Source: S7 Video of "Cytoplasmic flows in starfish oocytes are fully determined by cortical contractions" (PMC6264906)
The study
The authors film oocytes of the bat star Patiria miniata during meiosis I, when a surface contraction wave passes over the cell. They measure cell shape and internal flow, and compare the flow with a hydrodynamic model.

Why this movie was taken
It is the flow measurement for one oocyte, whose plain transmitted light recording is a separate movie. No inhibitor is mentioned for this cell. It is a single panel, a 2D slice in transmitted light with no fluorescent marker; contrast comes from natural yolk particles (1-2 µm). Red arrows are local flow velocities from particle image velocimetry, which tracks image patches between frames; key arrow 0.20 µm/s. Arrows can be unreliable where contrast is low. The clock runs from 0 to 10 min; scale bar 50 µm. Oocytes are about 180 µm across. The animal and vegetal poles are not marked, and whether the jelly coat was removed from this cell is not stated.

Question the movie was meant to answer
How does the cytoplasm move in different parts of the oocyte over time, and how does this compare with changes in cell outline?

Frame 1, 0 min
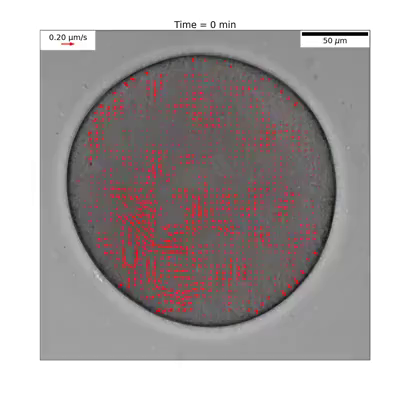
The oocyte is a single giant cell in meiosis I. Its yolk-filled cytoplasm is enclosed by a thin actomyosin cortex under the plasma membrane, which sets surface tension and therefore shape. Work in starfish oocytes shows that after the nuclear envelope breaks down, a gradient of Cdk1-cyclin B activity, higher on the animal side, declines as the cell leaves meiosis I. This lets a band of Rho activity, and with it myosin contraction, sweep from the vegetal to the animal pole. At this scale and speed viscosity dominates, so squeezing one part of the cortex should push nearly incompressible cytoplasm elsewhere almost at once. The yolk particles act as built-in tracers, so the movie asks whether the internal flow follows the shape change.

The oocyte now appears to be at rest, before any visible wave. Its outline is smooth and nearly circular, about 200 µm across, as expected if cortical tension is close to uniform. No intact nucleus stands out in this slice, which fits meiosis already under way, though it could lie out of focus. Yolk motion is mostly far below 0.20 µm/s and forms no cell-wide stream. Slightly stronger motion in one off-centre region could be weak local stirring or tracking noise. The unmarked poles leave the wave's starting side unknown.

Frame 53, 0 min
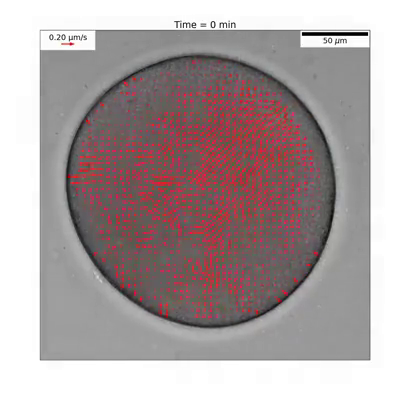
The yolk now moves together over a larger part of the oocyte, although the cortex has not visibly changed the cell's shape. Small patches of motion that kept changing in pattern have given way to a broad area, from the centre out toward one flank, where neighbouring yolk particles share similar oblique velocities. Speeds remain well below 0.20 µm/s across most of the interior.

Because viscous cytoplasm transmits force across the cell, a slight imbalance in cortical tension could align yolk over such distances, so this may be the first sign of wave-driven flow. The smooth, nearly circular outline neither shows a contracting band nor reveals the poles. A tiny shift of the whole oocyte could also give aligned arrows. The longer arrows at one edge appear only now, where contrast is poor, so they are weak evidence for a cortical push.

The stirring noted earlier recurred in the same region with changing swirls, then faded; it could be local cytoplasmic motion or poor tracking there.

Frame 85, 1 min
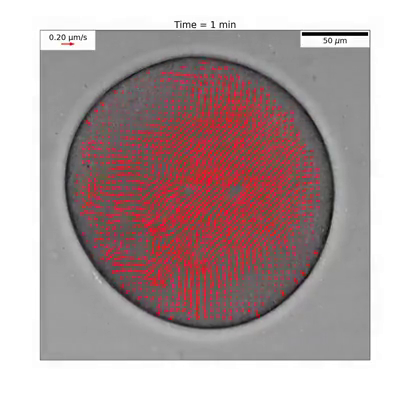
The oocyte's yolk is now moving as one broad stream along a single oblique axis, toward the end of the cell that has a small bright fleck of debris outside it. The plain recording of this same cell shows that direction, which the arrowheads here are too small to give. The aligned region has grown from the opposite flank across the centre, fading at first and then strengthening through the later part of the interval. Central speed has reached about 0.2 µm/s, with most of the cell slower. This is what viscous cytoplasm would do if cortical tension were becoming uneven, probably as the contraction wave is being prepared.

The cortex shows no clear contracting band, and the outline stays nearly circular. The whole cell has shifted by about 1.5 µm in the same direction, but several times more slowly than the central yolk, so drift supplies only a small part of the stream. Yolk under one flank is already lagging and, relative to the cell, creeping the other way.

Near the debris end, patches still change direction, from turning flow or weak tracking. The poles remain unassigned.

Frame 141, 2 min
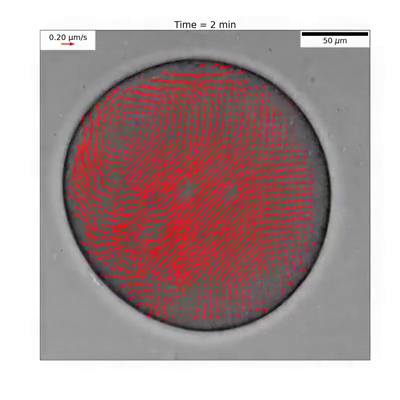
The oocyte's flow is changing from a single central stream into a circulation. The oblique stream through the middle persists, carrying yolk toward the debris end at about 0.2–0.26 µm/s, while yolk along one flank now runs the opposite way, parallel to the cortex, and bends inward around slow spots. This edge motion was weak and patchy for most of the interval, then strengthened and joined into a curved layer near the end. Nearly incompressible cytoplasm confined by the cortex has to turn and return somewhere. Cortex sliding along that flank, away from the debris end, could drag the yolk beside it and leave the middle to flow back, as tension gradients do in other cells.

The outline gives little matching deformation: the cell remains nearly circular, shortened by at most about 2 µm along the stream, with no visible contracting band. The whole oocyte has drifted a further 2–3 µm toward the debris end, which accounts for only about a fifth of the central speed and none of the counterflow. Tangential motion near the cortex, rather than squeezing, is therefore the likelier driver. The poles are not yet assigned.

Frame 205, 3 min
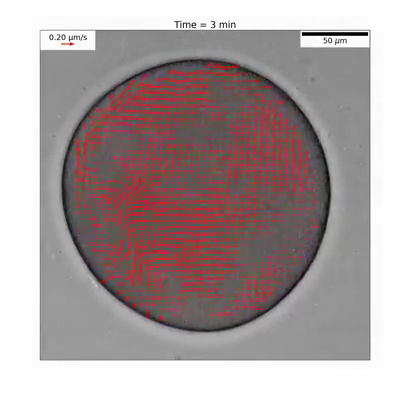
The oocyte's internal stream has peaked and is now dying down, so the force driving it has probably fallen. The yolk kept its strong oblique stream toward the debris end early in the interval, at about 0.26 µm/s in the centre. The stream then weakened at the opposite end, retreated into the debris-side half and slowed to roughly half its peak. Viscous cytoplasm has no momentum to coast on, so this cell-wide slowing suggests a lull or a change in cortical tension. The oocyte itself shifted by only about 1 µm and contributes little to these speeds.

The curved flow along one flank, running away from the debris end around a slow spot, lasted most of the interval and fades together with the stream. The two limbs therefore look like one circulation with one driver, probably cortex sliding along that flank. A weaker layer beside the opposite flank runs in the same sense. The shortest arrows snap to straight rows and columns, so their exact directions are unreliable.

The outline stays nearly circular with no contracting band, so the flow has risen and fallen with almost no shape change.

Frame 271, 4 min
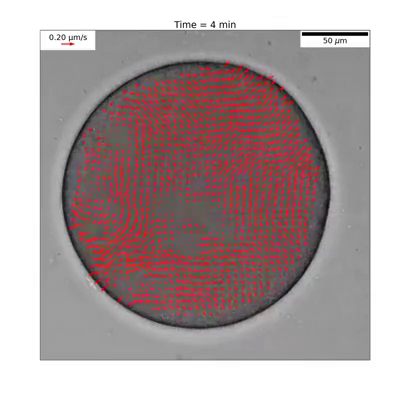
The oocyte's central stream toward the debris end dies out, and the cortex shows its first shallow shape change. The stream persisted for a while, chiefly in the half away from the debris, so the slowing I noted was not the end of that flow. It then faded to almost nothing through the middle. Yolk in two opposite outer regions still moves, in opposite senses: on one side away from the debris end, on the other toward it. By the end, this cortex-parallel motion surrounds an off-centre region that is nearly still. Some of it may be residual circulation; slight rotation of the whole oocyte could add to it.

The outline has shortened by about 4 µm along one axis with little change across it. Two shallow flattenings have appeared on the cortex, one on each side of the end opposite the debris, with that end less curved too. Paired flattenings in a 2D slice are what the start of a contracting ring would look like. In starfish oocytes the surface contraction wave begins as a flattening at the vegetal pole, opposite the spindle (PMC5636809), so the end away from the debris is probably the vegetal side, though the change is still small.

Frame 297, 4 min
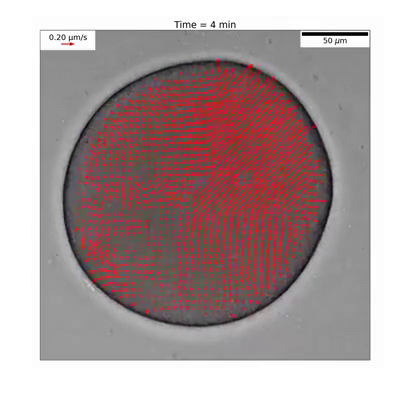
The oocyte has probably begun its surface contraction wave: shape and internal flow now change together, and the stream reverses. The two flanks beside the end away from the debris flatten and draw in by about 2 µm each. That end bulges outward by about 2.5 µm, and the debris end also moves out slightly. The cell lengthens by about 5 µm along the line joining the two ends and narrows by about 4 µm across it. In a 2D slice, a contracting ring appears as two opposing flanks like these.

The yolk responds as nearly incompressible fluid should. Cortex-parallel motion persists briefly, then streams beside the two flanks turn and merge into an oblique flow into the bulge, opposite to the stream of the first minutes. It starts in the half nearest the bulge, where the core approaches or slightly exceeds 0.20 µm/s; the slow region lies toward the debris end.

Because the flattening first appeared beside the bulging end, that end is probably the vegetal side, where the wave starts in other starfish oocytes (PMC5636809), and the debris end the animal side. Rotation of the whole cell cannot explain this converging flow.

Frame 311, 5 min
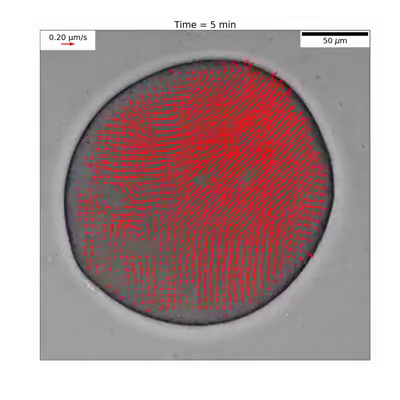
The oocyte's contracting ring is probably still tightening around the cell, and the squeeze draws more of the yolk into the flow toward the bulging, likely vegetal, end. The cell lengthens by another 3 µm along its axis and narrows by about 2–3 µm. The bulge advances by nearly 2 µm, the flanks draw in by about 1 µm, and the cortex on either side of the debris end by slightly less. The corner at the debris end itself still moves outward, so this end is being left behind as the ring closes rather than contracting first.

The flattened stretches have shifted along the outline since they appeared. On one flank the flattest cortex lies about 40 µm nearer the debris end than at the start of the previous interval, and on the other it has shifted similarly. That is the movement of a band travelling away from the bulge.

Yolk from beside both flanks converges into the oblique stream, which strengthens to about 0.2–0.25 µm/s and spreads back past the cell centre. Whole-cell movement supplies under half of that speed. The slow region shrinks toward the debris end, where its small swirls keep changing and are probably unreliable.

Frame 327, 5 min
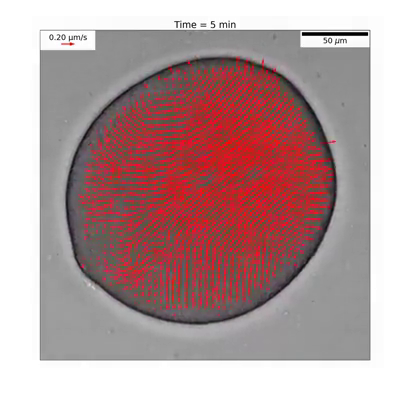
The oocyte's contracting ring now squeezes the cell's middle harder, and the displaced yolk forms a nearly cell-wide flow from the debris end into the bulge. The cell is now about 20 µm longer along its axis than it is wide, with two straight flanks. Contraction waves in other starfish oocytes also deform the cell most near the equator (PMC5636809). The bulging, likely vegetal, side advances by about 2.5 µm, while the cortex on either side of the debris end draws in by about 1–1.5 µm and its blunt corner sharpens. The cell moves outward more at the bulge than it retreats behind, so drift alone does not explain the change.

The slow region at the debris end fills with moving yolk, reopens briefly, then is recruited again. Yolk from both flanks converges into the stream, which reaches about 0.35 µm/s in the centre, well above the key arrow, and fans apart near the bulge. Nearly incompressible cytoplasm would do this as a ring narrows the cell behind a cortex that can still yield. Edge arrows at the bulge point outward, supporting this direction.

The flattest cortex continues to shift along both flanks toward the debris end.

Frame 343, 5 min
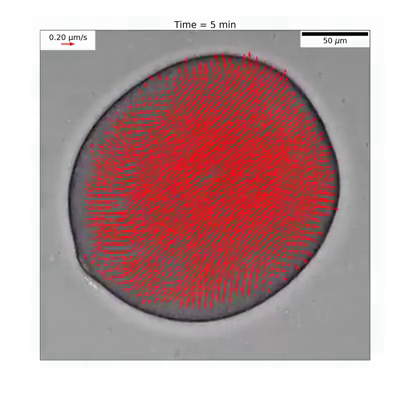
The oocyte's contracting ring keeps moving toward the debris end, and the stream toward the likely vegetal bulge now takes up almost all the visible yolk. Yolk near the debris end, including the last slow swirls, joins the oblique flow in stages, with brief relapses. Beside the two sides flanking that end it moves inward toward the stream, and it still fans outward at the bulge, where more edge arrows point out. Nearly incompressible cytoplasm moves this way when it is squeezed from the side the ring is entering and yields on the side the ring has left.

The bulge advances by about 2 µm and the sides of the debris end draw in by 1.5–2 µm. The cell as a whole moves at about 0.15 µm/s, which is over a third of the central yolk speed of about 0.4 µm/s; the rest is flow relative to the cell.

The corner at the debris end retracts less than its surroundings and becomes a small nub, with a paler, yolk-poor patch appearing just inside its outline. Its place at the far end of the wave's path, the likely animal pole, makes an emerging polar body possible; a lifted surface layer beside the debris would look similar.

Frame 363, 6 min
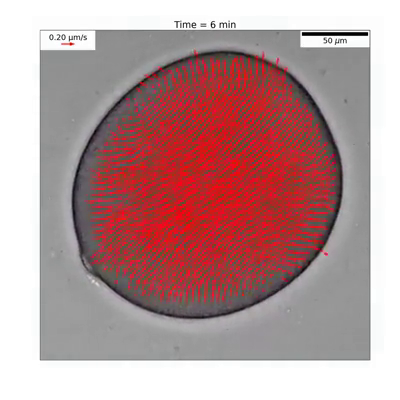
The oocyte's contraction wave is at its most forceful: the cell is most elongated, and the yolk stream into the likely vegetal bulge reaches its peak, nearly 0.5 µm/s in the centre. The ring's flattened stretches have passed the middle of the cell, and the fastest flow has spread back with them into the half nearest the debris. Small slow patches beside one side of that end persist, then shrink late on. Ahead, yolk fans outward over a broader front, and more edge arrows point out through the cortex.

The sides of the debris end draw in by about 2–3 µm and the bulge advances by about 2.5 µm. The cell moves bodily at about 0.2 µm/s, less than half the central yolk speed. Yolk just under both flanks runs toward the debris end relative to the cell, opposite to the central stream. The cortex is probably being pulled toward the advancing ring and dragging this yolk with it.

The nub stands out more sharply, as a pale, granular, yolk-poor pocket whose outline is continuous with the cell surface. In starfish the polar body forms as such a bulge, with contraction concentrated at its base (PMC3832532), so this is probably the first polar body protruding at the animal pole.

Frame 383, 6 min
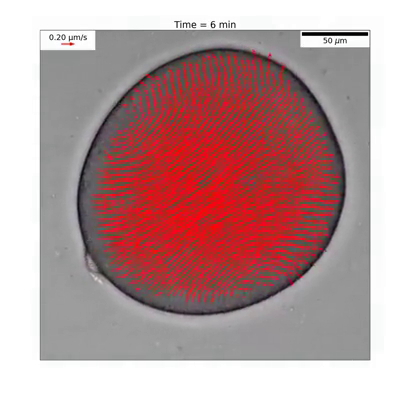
The oocyte's contraction wave has moved into the half of the cell nearest the debris, the likely animal side. One side of that end draws in by about 4 µm and the other by about 3 µm, while the vegetal edges advance by about 2 µm. The cell shortens by about 5 µm along its axis. Its middle, released behind the ring, stops narrowing and widens by about 2 µm. The flattened stretches have moved on along both flanks toward the animal end, as a travelling band should.

The yolk keeps converging from the animal end and fanning out ahead, with its strongest flow, about 0.4 µm/s, now in the animal half. On both flanks the turning zone between inward and outward motion has moved toward the animal end, following the band: cortex ahead of it is being squeezed, cortex behind it yields.

The nub is now a clear, granular pocket outside the dark cell margin, which runs almost smoothly behind it. The cell margin has apparently closed in beneath the bulge, as expected when contraction at its base pinches off a polar body. Without a chromosome or membrane marker this stays probable; the adjacent debris, present from the start, is a separate object.

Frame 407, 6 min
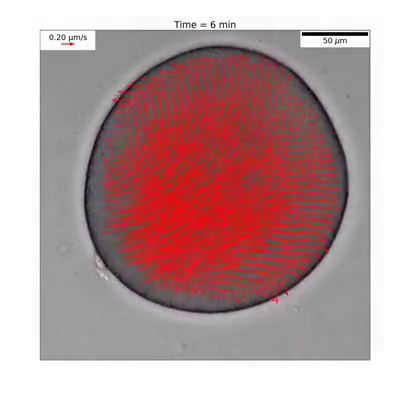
The oocyte's contraction wave is closing on the animal end, and its push reaches the vegetal side more weakly. One side of the animal end draws in by about 5 µm and the other by about 3–5 µm near the debris, less further away, while the vegetal edges advance by about 2 µm. The cell shortens by about 5 µm along its axis and widens by about 4–5 µm across its middle. The ring has passed there and the cortex gives way again.

The yolk stays fast in the animal half, while flow slows near the vegetal front. On both flanks, inward motion is confined closer to the animal end and turns sooner into outward motion. Nearly incompressible yolk is therefore spreading into the relaxing sides as well as the front. The flattened stretches are now close to the animal end on both sides, having run along the outline at roughly 1 µm/s.

The clear pocket shrinks and rounds up against the dark cell margin, moving with the cortex and the debris by about 5–6 µm. This is how a polar body would look as its base constricts, and it rules out debris anchored firmly outside the cell.

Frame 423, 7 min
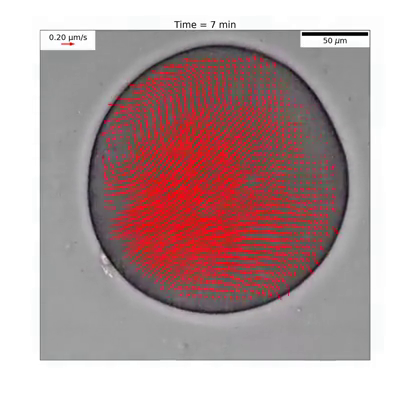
The oocyte's contraction wave is ending at the animal pole. The animal end draws in by about 2–5 µm, but the vegetal edges have almost stopped advancing, at well under 1 µm. The cell shortens by about 4 µm along its axis and widens by about 3 µm across it, so it passes through an almost circular outline. This is mostly a change of shape, and whole-cell displacement contributes less to the stream than before. The flattened stretches have reached the cortex on either side of the pocket and are becoming shallower.

The yolk remains fast in the animal half, but a slow zone opens beneath the vegetal front and gradually spreads inward. Along both flanks, yolk turns outward, and a few edge arrows point out there. Nearly incompressible cytoplasm squeezed from a small animal cap spreads into the nearest yielding cortex, now the flanks, so less of the push reaches the far end. The yolk has not reversed.

The pocket has condensed into a small, bright, rounded body against the cell surface, probably the first polar body.

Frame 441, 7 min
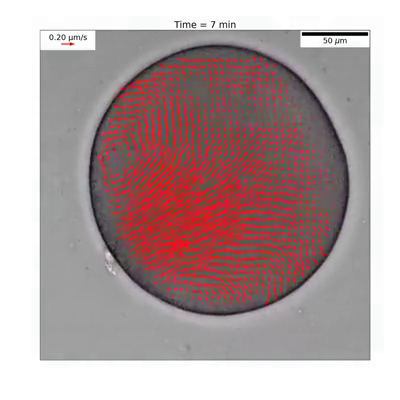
The oocyte's stream now stops well short of the vegetal front, because the contracting ring has shrunk to a small cap at the animal end and displaces less yolk. Yolk beneath the front slows first, then the slow zone spreads to about the cell centre. The strongest flow shrinks into the animal half and weakens, with the centre falling from about 0.25 to 0.15 µm/s. Nearly still patches form within the slow zone, though their positions shift.

The yolk that remains in motion turns aside earlier: along one flank it curves outward around a slow spot, and along the other it bends toward the cortex. This paired turning is what nearly incompressible cytoplasm does when pushed from one end into flanks that give way. Accordingly, the animal cortex draws in by about 1–4 µm, both flanks move out by about 1.5 µm, and the vegetal front barely moves. The cell is now shorter along its axis than across it.

The vegetal front looks slightly straight, but that flattening was already there when the wave began and only becomes more obvious as the flanks widen, so it does not show a new contraction arriving. Short arrows in the slow zone are too unreliable to show reversal.

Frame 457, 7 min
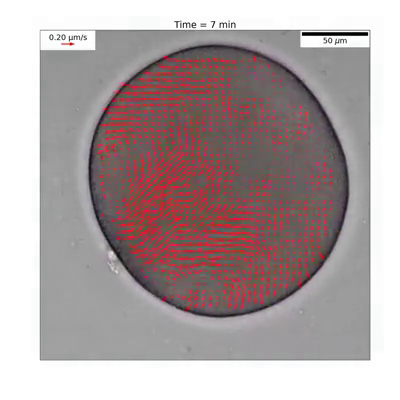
The oocyte's last squeeze at the animal end sends yolk sideways, and the central stream is collapsing. The fast region in the animal half thins progressively, with its clearest loss late on, while the slow zone spreads from beneath the vegetal front to the cell centre. What remains divides: one branch bends toward one flank, where yolk over a broad area now moves outward, and the other curves into the opposite flank. Edge arrows point outward on both sides.

The outline agrees. The cortex at the debris draws in by roughly 2 µm, the vegetal front stays straight and draws in by less than 1 µm, and both flanks bulge by about 1 µm. Being shortened along the stream and widened across it, with its centre almost stationary, the cell is changing shape rather than drifting, and nearly incompressible yolk must fill the widening flanks.

This favours a fading push from the animal cap, with the cortex behind the wave relaxing, over any new contraction at the front. A slow patch near the animal end comes and goes, so it is probably unreliable. The yolk has not clearly reversed. The small rounded body beside the debris stays attached to the cell surface and brightens.

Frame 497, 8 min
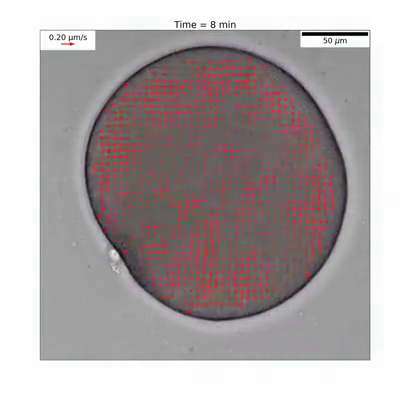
The oocyte's contraction wave has probably run out at the animal pole, so the stream it drove has stopped. The stream first broke up around its bend, shrank to a patch and then died out, leaving slow, changing motion through the middle. Sideways flow on one flank outlasted it before weakening. Because viscous cytoplasm cannot coast, this loss means that the cortical forces have come close to balance.

The outline begins to recover. The vegetal front draws in by about 2 µm, while the cortex on either side of the animal end bulges by about 2.5 µm. This is what relaxing cortex around the animal cap would allow as tension evens out, without any new contraction at the front; some backward movement of the cell adds to it. Yolk now moves mainly near the periphery, and slight drift toward the animal side fits early return flow, although the short arrows cannot confirm it.

The cortex beneath the small rounded body instead draws in by about 1–2 µm, with a dark zone under it. It may remain contracted there. A notch beneath a newly formed polar body would look like this, so the body, now bright and about 7 µm across, is probably the first polar body.

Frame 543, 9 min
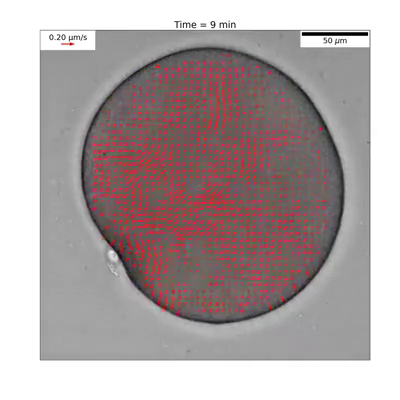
The oocyte is probably relaxing after the wave, with the cortex around the animal end rounding out again. The vegetal front draws in by about 2 µm, and the animal shoulders on either side of the debris bulge by about 3 µm. Overall width and height barely change, so part of this is backward movement of the whole cell. The cortex beneath the small rounded body moves out by only about 1 µm, so its indentation now stands out between the bulging shoulders. It has lasted, which favours residual contraction at the polar body site, or a tether, over a brief fold.

The yolk has not formed a second cell-wide stream. Short-lived oblique and curving patches, mostly below 0.20 µm/s, appear near the indentation, through the centre and then across one flank, changing orientation each time. Yolk could be redistributing under shifting cortical forces, but tracking noise or jerky cell movement could produce similar patches. A few edge arrows at one animal shoulder point outward, supporting the early return flow suggested before. No new band of flattening crosses the cell, so nothing suggests a second contraction.

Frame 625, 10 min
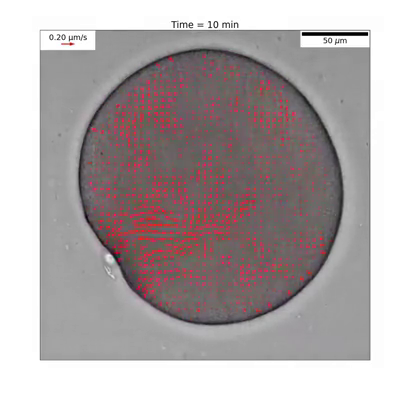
The oocyte's cortical forces are probably coming back toward balance, as the yolk slows across much of the cell while the outline makes only a small further shift toward the animal side. The vegetal front draws in by roughly 2 µm and the animal shoulders move out by about 2–3 µm, over a much longer interval than before, with width and height nearly unchanged. Backward movement of the whole cell can therefore explain much of this, and little squeezing is needed.

The yolk forms only brief patches of changing orientation, mostly near the indentation. The sideways patch beside it at the end is too recent to call a renewed stream. Since viscous cytoplasm cannot coast, the quiet interior fits a wave that has finished at the animal pole.

The cortex beneath the small rounded body now moves outward by about 4 µm, carrying body and debris with it, so it is no longer held still. The dark zone shrinks, but the notch remains and a straightened stretch ends in a faint corner. Local cortical tension probably persists around the likely polar body. The cell stays some 17 µm shorter along its axis than across it, so rounding is incomplete.

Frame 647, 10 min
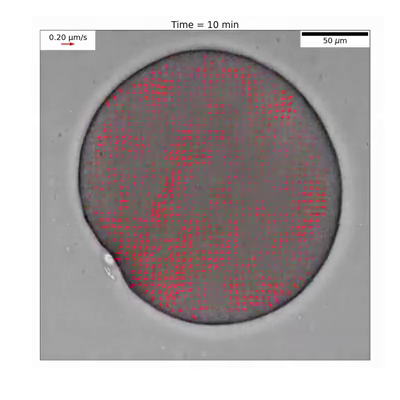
The oocyte is close to mechanical rest again, with no visible drive left strong enough to organise its yolk. The sideways patch beside the indentation vanishes almost at once, confirming that it was not a renewed stream. A similar band then runs from the centre to the opposite flank but quickly breaks up, leaving weak patches of changing orientation. With so little real motion, many of these are probably tracking noise, though small local stirring remains possible.

The cortex agrees: the outline moves by less than 1 µm anywhere. Earlier, the cell-wide stream rose and collapsed along with squeezing and widening of the outline. Flow and shape now fade together, as expected if cortical forces drive viscous cytoplasm.

The notch persists, so the cell has not fully rounded up; residual local tension or a tether probably holds it. The small bright rounded body, about 7 µm across, still sits in it beside the debris. It took shape only as the wave arrived here, so it is probably the first polar body, which would mark this end as the animal pole. No chromosome marker confirms it.

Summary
The oocyte's contractile cortex probably drives its viscous, nearly incompressible cytoplasm, in two phases of opposite direction. At 0 min the cell was nearly circular and its yolk almost still. From about 1 to 4 min the central yolk streamed toward the debris end at up to about 0.26 µm/s while yolk under the flanks ran the other way, with little shape change. Late in minute 4 the stream reversed. Two flattenings appeared beside the opposite end and travelled along both flanks to the debris end by about 7 min, at roughly 1 µm/s. Meanwhile the cell first elongated, then shortened, and yolk streamed away from the debris end at up to nearly 0.5 µm/s.

During 7 min the band ended, yolk turned into the widening flanks and the stream collapsed. From 8 to 10 min the outline relaxed back with only patchy internal motion. Starfish contraction waves run from vegetal to animal pole (PMC5636809), so the debris end is probably the animal side. A small rounded body, probably the first polar body, formed there as the band arrived. The poles themselves are unlabelled.

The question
The movie answers much of it. Flow varies by region and reverses in time, and the main stream follows the outline. The 6 min frame shows the elongated cell, with yolk converging from the debris end and fanning at the vegetal end. The 7 min frame shows flow confined to the animal half and turning sideways as the flanks widen. By 10 min flow and shape change had both faded.

The 2 min frame shows a circulation in a nearly circular cell, so outline change alone does not account for all flow; tangential sliding of the cortex probably adds to it. Flow direction in the early part was read from the plain recording of this cell, which ends at 8 min, so return flow at 8–9 min is weakly supported. Whole-cell displacement, weak edge tracking and a single slice limit a quantitative comparison, and the movie contains no model prediction.

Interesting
1. The whole oocyte moves about 6 µm toward the animal end in the first 4 min, then about 20 µm the other way by 7 min, and partly returns. Each time it moves opposite to the yolk under its flanks, relative to the cell, as a body does when it swims by sliding its surface. The displacement is fairly certain, its cause is not: loose specks outside drift the same way, less and unevenly, so dragged fluid or some stage movement could contribute. Beads outside the cell plus labelled cortex would separate these.

2. A pale pocket bulges at the animal end near 6 min and rounds into a small bright body by 7 min, and a lasting notch then forms beneath it. I am fairly confident that it is the first polar body, beside older debris; a lifted surface layer is the alternative. Labelling chromosomes and membrane would decide.

3. Yolk circulates before clear deformation, at about 1–4 min. Cortex sliding toward the vegetal side, where the wave then starts, would explain the direction of both limbs, and drift supplies only about a fifth of the central speed. The sliding itself is not seen. Tracking labelled myosin or cortex in 3D, with and without Rho inhibition, would test it.

